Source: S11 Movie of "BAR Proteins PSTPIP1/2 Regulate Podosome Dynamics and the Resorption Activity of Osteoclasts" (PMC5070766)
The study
The authors work with osteoclasts, large multinucleated bone-digesting cells, here derived from mouse Raw264.7 cells with RANKL. They deplete the membrane-scaffolding proteins PSTPIP1 and PSTPIP2 or their binding partners by siRNA and examine the F-actin-rich podosomes and sealing zones and the digestion of a bone-like surface.

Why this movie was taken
It is the control for two companion movies of osteoclasts depleted of the lipid phosphatases SHIP1 or SHIP2. Cells were plated on hydroxyapatite-coated (bone-mimicking) surfaces and infected with an adenovirus encoding the actin-binding domain of ezrin, which labels F-actin, including sealing zones. The caption calls the tag mRFP; one passage of the text says GFP. Single greyscale fluorescence panel; brighter means more label. Stated interval 1 frame per min (100 ms per frame) for about 30 min; the file has 32 frames. No clock or scale bar is printed. The exact control treatment is not given in the caption.

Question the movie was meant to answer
In control osteoclasts, what do the actin-labelled sealing zones do over about half an hour, in size, shape, position and number?

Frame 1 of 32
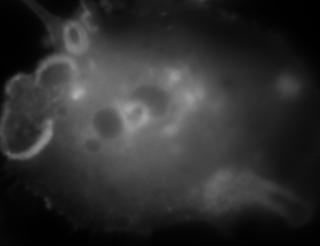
An osteoclast digests bone beneath a sealing zone, a closed belt of densely packed podosomes. Each podosome has an actin core, surrounded by looser actin and integrin adhesions to the substrate. Inside the belt, the cell's ruffled border secretes acid and proteases, and the belt confines them against the mineral. Because podosome actin in other studies turns over within minutes, a belt can persist while its parts are replaced, and can expand, move, fuse or break up if assembly and disassembly become unbalanced. In this control, the ezrin actin-binding probe will show how belts behave with SHIP1 and SHIP2 presumably intact, as the reference for the depleted cells.

At the start, this large spread osteoclast already has an established belt at one end. Its F-actin is concentrated in a lobed contour around a dimmer, finely speckled interior, strongest along two outward-bulging arcs and weak on the side facing the cell body. The lobes could reflect earlier fusion of rings or uneven expansion; one frame cannot distinguish them. A small, thick, complete ring and a short bent strip sit beside it, though their cell of origin is unclear. In the cell centre, amid diffuse probe and blurred actin-rich patches, a small thick-rimmed ring lies between two dark rounded areas, probably nuclei or vacuoles; it may be a young sealing zone. At the opposite lower corner, an elongated loop runs out of a diffuse actin patch.

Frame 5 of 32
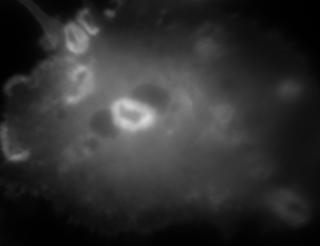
The osteoclast is taking its old belt apart at the cell end while enlarging a young one near its centre, within about four minutes. The small central ring thickens and brightens steadily, and widens for about three minutes, into a closed band around a dim core, as expected if podosomes are being added and packed faster than they are lost.

The lobed belt fails piecemeal. Its lower arc is lost from the inner end outward, leaving a short remnant at the cell edge, and its upper arc fades as a new C-shaped actin band gathers on the side facing the cell body. Local disassembly with fresh assembly fits better than the whole belt sliding; a focus change would not explain opposite behaviour in neighbouring belts. Released actin may feed the central ring, though this is a guess. The small neighbouring ring persists, while the loop at the far lower corner shortens as the diffuse actin behind it disperses, so turnover is set locally. Whether the growing belt resorbs mineral cannot be seen.

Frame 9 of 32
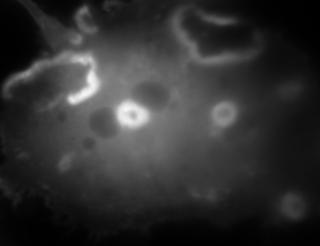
The osteoclast now runs birth, expansion, joining and shrinkage of sealing zones side by side, within four minutes. Far from the old belt, a diffuse actin patch hollows out and spreads into a large, dark-centred belt, fastest in the first three minutes and still weak at its outer end. Its widening cannot be a focus effect. Probably podosomes are added along the outer rim and lost from the inner one, as described in other osteoclasts [PMC3230604]. A second patch closes into a small ring.

The C-shaped band brightens and joins the recovering upper arc while the actin on its inner side disappears, making one large horseshoe. This suggests fusion with remodelling; the faint side leaves the seal apparently incomplete. The remnant at the cell edge is lost.

The central ring instead contracts, narrowing its enclosed area even as its rim grows brighter, so its early growth did not commit it to expansion and its podosomes are probably packing more densely. The loop at the lower corner rounds into a shrinking ring. The small neighbouring ring shrinks and opens, while the bent strip beside it opens into a crescent. Opposite fates so close together favour local control of podosome turnover.

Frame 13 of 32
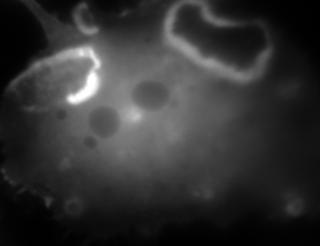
The osteoclast is now concentrating its F-actin in large belts as its small ones collapse. The central ring closes inward: its lumen fills by the third minute while its rim narrows, then its actin drops sharply to a faint patch. The newer small ring, formed since frame 5, fills in and vanishes too, and the ring at the lower corner keeps shrinking more slowly. Podosome loss at the outer rim outpacing replacement would explain this; a focus shift would not, because the large belt stays crisp.

That belt grows and brightens, and its weak outer end closes thinly, apparently completing the seal, although part of the rim now runs along the edge of the field. It advances fastest at its outer corner facing the cell body, where a new band appears outside the old rim and the inner stub is then lost, smoothing the kink there, so its growth is locally biased. Small rings may need to pass a critical size to survive, but this is only a guess.

The horseshoe keeps strong actin on the cell-body side as its outer end fades and faint speckles appear inside it, so it stays open. A faint new ring appears near the cell's lower margin, so initiation continues despite the losses.

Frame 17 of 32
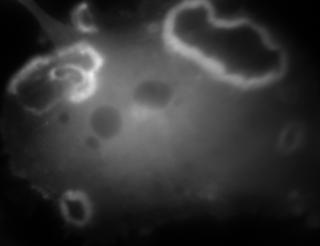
The osteoclast is rebuilding its belts by making new actin bands beside old ones. In the horseshoe, the strong cell-body side stays in place at first, then dims and loosens over the last two minutes, as a thin hooked band sharpens inside the enclosed area. The upper arc weakens midway and partly recovers, and a faint lower arc returns, nearly closing the outline. Podosomes are probably reassembling along a new path inside the old belt, subdividing it; simple sliding would not leave both bands visible.

The large belt opens at its outer end within a minute, briefly shows a doubled rim there, then re-forms farther out. Its seal was therefore not stable, and expansion seems to involve local breakage and repair.

The lower-margin ring widens and brightens fast, and another faint ring opens near the far margin. The first began small yet grew, so size alone probably does not decide fate, weakening my critical-size guess. The ring at the lower corner breaks into spots and almost disappears, ending a slow collapse that began in the first minutes. The central patch disperses early.

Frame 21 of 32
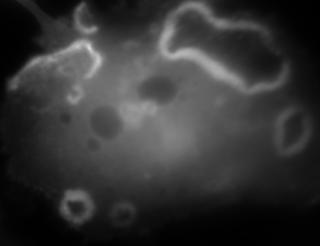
The osteoclast is now dismantling the horseshoe while starting new rings elsewhere. The horseshoe's cell-body lobe collapses within two minutes. The hooked band briefly joins the remaining arc into a smaller loop, then dissolves, so the subdivision I proposed was only transient. Only the upper arc and its corner stay strong. A faint actin patch where the lobe was lost hollows into a tiny ring, so the site can restart assembly, perhaps from surviving podosomes.

The large belt enlarges by remodelling its rim: at the corner nearest the cell body, a small hole opens within the band, then its inner wall disappears and the pocket joins the enclosed area. New podosomes outside and loss inside would do this. Its outer end thins again, leaving a probable gap.

The far-margin ring widens quickly, while the lower-margin ring thickens and rounds up with little growth. Another ring appears beside it. The central patch regathers and forms a faint ringlet, so its dispersal was not final.

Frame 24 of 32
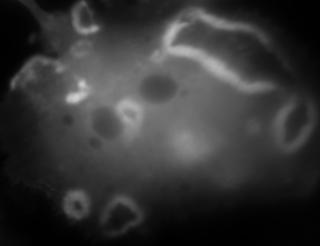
The osteoclast finishes dismantling most of the horseshoe and rebuilds actin at several sites, some on its old footprint. The corner that had stayed strong fades within a minute and is nearly gone by the second. The upper arc then retracts to a short, speckled stretch at the cell edge, and a faint ringlet appears near the lost corner. The tiny ring I described opens into a bent, very bright actin band, so it has not become a closed seal. Local reassembly is likely; reuse of released actin is possible but untested.

The large belt loses its outer end, confirming the gap, while its long sides stay strong. At the cell-body end, its rim splits into two strands and faint actin gathers outside the corner, probably another round of rim remodelling.

The central ringlet thickens and brightens. At the lower margin, the older ring shrinks around a narrowing lumen while its younger neighbour widens rapidly into an irregular belt. These opposite fates, side by side, again favour local control of podosome turnover.

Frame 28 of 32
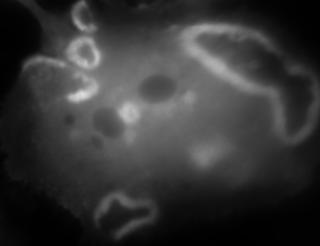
The osteoclast fuses two sealing zones: the large belt, open at its outer end, joins the far-margin ring. The ring's facing wall fades within a minute as the belt's long sides reach it, and by the second minute one outline surrounds a shared interior, with a waist later marking the junction. Podosomes probably disassemble where the rims meet while the outer walls link up, as proposed for fusing belts in other osteoclasts [PMC3230604], so fusion also repairs the gap. This is the clearest fusion so far.

The belt's cell-body end retreats as its outer strand is lost and the inner one becomes the new tip. The faint actin outside disperses, so the remodelling there led to retraction, not growth.

On the old horseshoe footprint, the faint ringlet becomes a bright, closed ring within four minutes, and the bent band curls into a nearly closed hook. The upper arc loses its outer end and the cell edge beside it draws inward. The central ringlet contracts until its lumen almost fills, repeating the earlier collapse. The older lower-margin ring closes inward to a speck by the third minute and is gone by the fourth; its neighbour elongates but ends with a gap.

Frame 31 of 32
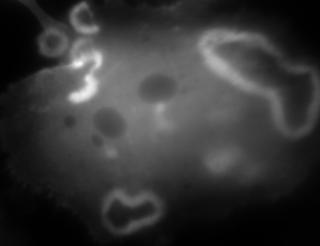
The osteoclast opens one sealing zone into another on the old horseshoe footprint. Within a minute the bright ring grows toward the hook, then its near wall breaks. By the third minute one side wall runs into the hook as a continuous, intensely labelled S-shaped band, and the ring's far side fades. Unlike the large belt's fusion, this leaves an open band, so joining rims need not yield a seal. As the upper arc thins and fades, the cell edge it followed draws in sharply within about a minute, while the dim flank farther out spreads slightly, turning a rounded bulge into a nearly straight margin. The arc may have anchored or stretched that bulge, though this is only a correlation.

The large belt stays fused, but its cell-body end retracts further, shrinking the enclosed area by about a fifth. The lower-margin belt closes its gap by the second minute, showing repair without fusion. The central ringlet completes its collapse in two minutes, while faint patches gather nearby. A new closed ring appears beside the thin process within a minute, then sharpens; its cell of origin is unclear.

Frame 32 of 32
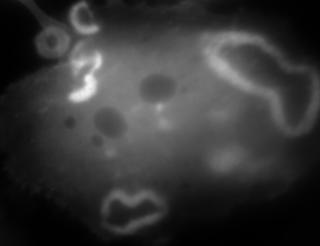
The osteoclast is still remodelling most of its belts in the last minute. The S-shaped band weakens along its upper arm: the intense end at the cell edge fades and spreads into a diffuse patch, and the bridge to the inner limb dims, while the hook stays thick and bright behind a thin neck. Podosome loss is therefore probably local even within one joined band, and the fusion there has yielded no seal.

The large belt's cell-body end retracts again, blurring at its tip, although the enclosed area stays sealed. The lower-margin belt remains closed as it reshapes slightly. The ring beside the thin process thickens, narrowing its lumen while its outer edge widens a little, much as the second small ring did before it filled in. The small crescent near the process is the exception: it has kept its shape and place for roughly 20 minutes, so fast turnover of a belt's outline is not inevitable, though its cell of origin is unclear.

Over the half hour, most control sealing zones formed, grew, fused, broke, repaired or vanished within minutes, often at different stages in one cell. The movie does not show whether they resorbed mineral.

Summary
Osteoclasts seal off bone under belts of podosomes, short-lived actin-rich adhesions. A belt lasts only while podosome assembly and loss balance around its rim, and this osteoclast kept shifting that balance locally. At 0 min it had a lobed belt at one end, a small central ring and an elongated loop at the lower corner. By 8 min the lobed belt had become a horseshoe, through partial loss and new assembly, and a large belt had hollowed out of a diffuse actin patch. The central ring closed inward by 12 min while the large belt grew; the corner loop shrank more slowly and was almost gone by 16 min. From 16 to 23 min the horseshoe was rebuilt in part and then mostly dismantled, as new rings appeared at the far and lower margins. Between 23 and 27 min the large belt, open at its outer end, fused with the far-margin ring into one enclosed area, which then shrank as its cell-body end retracted. Near 30 min two structures on the horseshoe's footprint joined into an open S-shaped band. The lower-margin belt repaired its own gap, and remodelling continued at 31 min. One small crescent beside a thin process held its shape and place for about the last 20 min.

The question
Most control sealing zones are highly dynamic. New ones start small and expand or collapse, usually within minutes and with uneven changes of shape. Their position shifts mainly because one side gains actin while another loses it, rather than by the whole belt sliding. Number changes through formation, fusion and disappearance, with no steady trend. Frames 1–9 show birth and expansion, 9–13 collapse, 21–24 dismantling, 24–28 fusion and 28–32 repair and retraction.

The movie answers the question clearly in qualitative terms for this field. It answers only partly overall: there is no scale bar, few cells are seen, part of the large belt reaches the field edge, and some rings' cell of origin is unclear. Other control movies of the study show similar remodelling. The SHIP1- and SHIP2-depleted companions each show a main belt that largely holds its place, but these are single cells. The movie cannot show resorption or, alone, any SHIP1 or SHIP2 effect.

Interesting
1. The osteoclast reuses assembly sites. The central ring collapsed, re-formed almost exactly in place between the same dark areas around 20–23 min and collapsed again; the horseshoe footprint also regrew rings. Leftover integrins, membrane lipids or altered mineral could mark these sites. The recurrence is clear, the cause a guess. Imaging integrin and phosphoinositide probes with actin, then mapping pits, would test it.

2. Joining belts have different outcomes: one union closed a seal, the other left an open band. Facing walls may disassemble on contact, as proposed for osteoclasts on patterned glass [PMC3230604], with sealing dependent on the outer walls linking. I am confident of the outcomes, less so of the mechanism. Faster imaging of podosome cores, with local actin or Rho perturbation, would test it.

3. The cell margin reshaped as the horseshoe's upper arc disappeared (27–31 min): the edge that had followed the arc drew in, mostly within a minute, while the flank farther out spread slightly, leaving a straight margin. The arc may have anchored or stretched the bulging edge, or the edge may have pulled in first and disrupted the arc. This is one correlation, so confidence is low. Local podosome disruption with membrane imaging would test it.

